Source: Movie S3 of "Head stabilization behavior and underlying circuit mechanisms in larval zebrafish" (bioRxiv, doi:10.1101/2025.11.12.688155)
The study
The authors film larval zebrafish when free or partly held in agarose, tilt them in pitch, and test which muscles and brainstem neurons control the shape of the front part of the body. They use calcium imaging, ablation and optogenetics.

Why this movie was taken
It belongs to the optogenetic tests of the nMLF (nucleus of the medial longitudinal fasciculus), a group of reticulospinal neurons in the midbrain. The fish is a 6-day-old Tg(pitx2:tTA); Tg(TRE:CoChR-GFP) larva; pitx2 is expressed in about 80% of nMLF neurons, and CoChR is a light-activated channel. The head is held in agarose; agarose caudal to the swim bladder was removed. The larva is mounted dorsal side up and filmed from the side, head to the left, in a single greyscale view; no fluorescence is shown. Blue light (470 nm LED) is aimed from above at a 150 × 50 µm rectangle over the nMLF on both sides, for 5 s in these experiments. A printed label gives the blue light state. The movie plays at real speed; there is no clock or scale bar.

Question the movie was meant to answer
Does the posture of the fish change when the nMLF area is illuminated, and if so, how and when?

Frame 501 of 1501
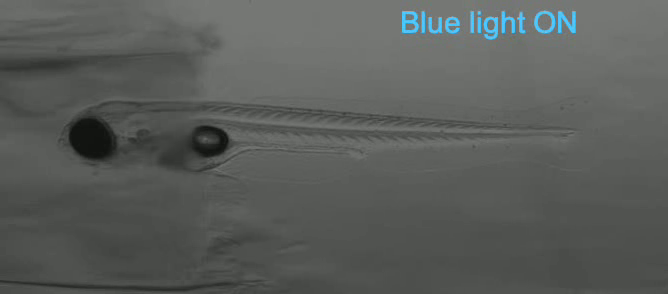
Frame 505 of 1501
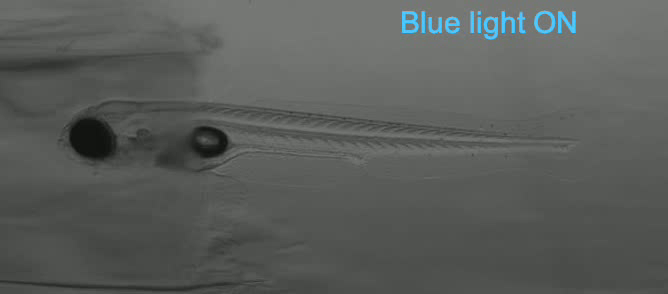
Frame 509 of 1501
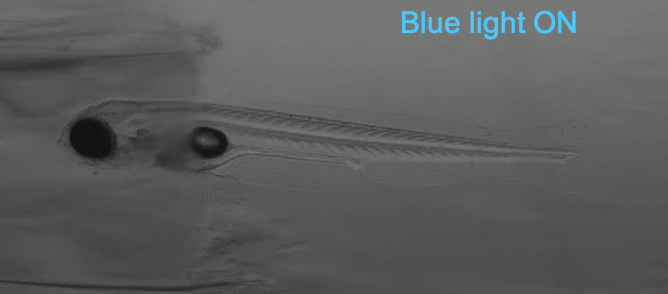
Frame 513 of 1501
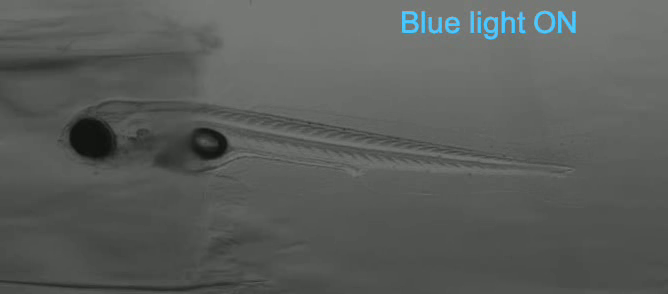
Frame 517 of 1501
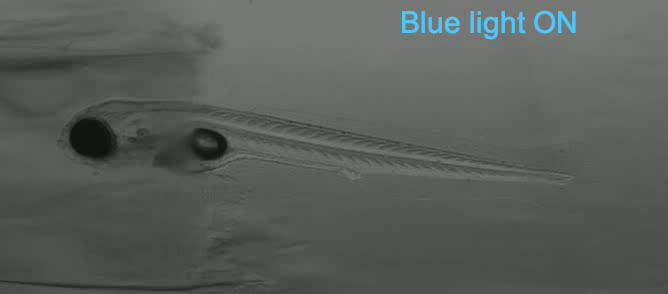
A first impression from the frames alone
The larva bends fast but unbends slowly, so release does not look like simple elastic recoil. Frames: the trunk reaches about 10 degrees of ventral bend within roughly 30-50 frames of light onset. After light-off it recovers only part of the remaining bend in the first 30 or so frames, and about a quarter of the peak is still present near frame 1169. Established: CoChR closing and relaxation of a muscle twitch take tens of milliseconds, and a larval tail has little inertia. Inference: either the passive restoring torque at this level is weak compared with viscosity, so the anterior trunk is almost neutrally compliant in pitch, or hypaxial drive outlasts the light through persistent nMLF or spinal activity. The first would let a small tonic drive set posture cheaply; the second would suggest a posture-holding mechanism in the circuit. This weakens the notes' assumption that the notochord would spring the tail back quickly. Gravity on the slightly dense tail also helps flexion and opposes return, and agarose creep could contribute.

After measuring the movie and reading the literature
Light-driven body bend releases slowly after light-off
In one zebrafish larva, light on a midbrain cell group bends the body downward within a third of a second, but after light-off half of the remaining bend takes 0.9 s to disappear and a fifth is left at 5 s; the paper plots the same slow release without discussing it, and the cause is untested.

What could not be tested comes first. Deciding why the bend lingers needs a paralysed larva bent to 10 deg for 5 s and released, and muscle or nerve recording after light-off. Neither is available, so the mechanism stays open.

What is seen is firm but narrow: one release in this movie, and 5 of 5 plotted trials from one fish in Fig. 7F. With its head held, the larva bends ventrally when light falls on the nMLF. Half of the bend is reached in 0.13 s and the peak, 10.2 deg, at 0.5 s. It then sags to 6.2 deg while the light is still on. After light-off about 29% of that goes by 0.3 s, half by 0.9 s, and 22% remains at 4.9 s. At frame 1168 it is 24% of peak, as the first reader wrote. A second measure agrees and the agarose is still, although a 0.6-1 deg eye rotation means a small head contribution is possible.

The release has a fast and a slow part, so it is not recoil of one spring against viscosity. A single mechanical constant above about 0.6 s would need active dorsal pull after light-off. This counts against the reader's weak-stiffness idea. Fast spontaneous trunk jerks that recover in 0.1-0.3 s agree, with the caution that the dorsal SCA muscle is active in similar jaw-linked transients. Gravity changes too little over 10 deg to matter (inference).

Two causes remain. Drive may outlast the light: CoChR closes within 20 ms in zebrafish motor neurons, so the tail would lie in neurons or slow muscle. Or tissue creeps during the 5 s bend. When I modelled creep with no drive after light-off, it fitted the release to 0.044 deg, which goes against my first preference. Creep predicts that 44% of a small held bend should linger; most control traces recover more fully, but two keep about a quarter. Example nMLF cells fall during a tilt and return after it, which gives no support to long after-discharge. I give lingering neuromuscular drive 45% and creep 40%.

The paper plots this behaviour but quantifies only maximum amplitude, and I found no discussion of the release. S1 and S2 hold the tilt and cannot test it. The nearest other paper opened, PMC10006170, stimulates TAN and scores mean angle at 4-5 s. What is new here is only the measured time course: a real, already plotted effect of modest interest.

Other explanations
1. Tissue viscoelastic creep during the 5 s bend, no lingering drive (about 40%). For: it fits the trace (creep time 5.1 s, drive decay 0.31 s). Against: the same model predicts 44% of a small bend held for 5 s is creep; in Fig. S6D most control traces recover more fully, but two keep roughly a quarter, by eye. It also needs drive to fall to 0.6 over a 4 s constant bend; bend in S1 is nearly constant (8.4 to 8.9, then 8.3 deg) while PHM calcium is roughly sustained in 3 of 3 head-up trials of another fish (Fig. 3D). Those are different fish and tilts, and example nMLF cells do fall.
2. Weak stiffness against viscosity as one slow time constant, the reader's first cause (about 5%). Against: checks. Fast trunk jerks in Fig. S1D recover mostly in about 0.1-0.3 s by eye. Limit: SCA and PHM calcium rise together in fast jaw-linked transients (Figs 3C, S2B), so the return may be actively pulled; and a brief jerk would leave only 0.06 deg of creep, so S1D says nothing about rival 1.
3. Posture-holding circuit activity specifically: about 20%, inside the leading reading. No direct evidence.
4. Mount creep or head rotation (about 5%). Agarose static; eye rotation up to 1 deg is a caveat.
5. Sensory response to blue light (about 5%): the control gives only about 1-2 deg.
Gravity is not a cause of the asymmetry: its torque changes by about 1.5% between 0 and 10 deg (inference). 
The shift-and-subtract linear test predicts -4 deg at 0.4 s after light-off against +4 observed, but drive adaptation explains that, so it does not favour any rival.

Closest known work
Nearest is the source preprint itself, Fig. 7F (opened): same preparation and time course. What is left as new is only the measured time constants and the test of mechanisms against them; no new phenomenon.
PMC10006170 (passages opened): same group, roll-tilt bend through TAN, nMLF and PHM; 5 s CoChR activation of TAN bends the body sideways, scored as mean angle at 4-5 s; PHMs contain slow-type fibres. Differs: lateral bend, TAN stimulation, no analysis of release found; its figures could not be viewed, so its traces may show a similar release. It cites an earlier nMLF optogenetic study that I did not open. 
PMC7170653 (passages opened): opsin closing times in zebrafish motor neurons; no posture. 
PMC7805709 (abstract only): active sarcomeres are viscoelastic; background. 
Searches in checks found no closer analysis.

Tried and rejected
Claim that lingering drive is clearly better than creep: withdrawn, since a creep model with no drive after light-off fits. Use of S1D jerks against creep: withdrawn for the same reason, and weakened against weak stiffness by SCA co-activity. Earlier limit of 0.3-0.5 s for a single mechanical constant: recomputed as about 0.6 s. Single-exponential release: rejected. Asymptote: not fixed by 5 s of data. Release in S1/S2: no such phase. A file search for digitising figures printed nothing, so figure values are by eye. The first S1/S2 script ran out of memory and was rerun.

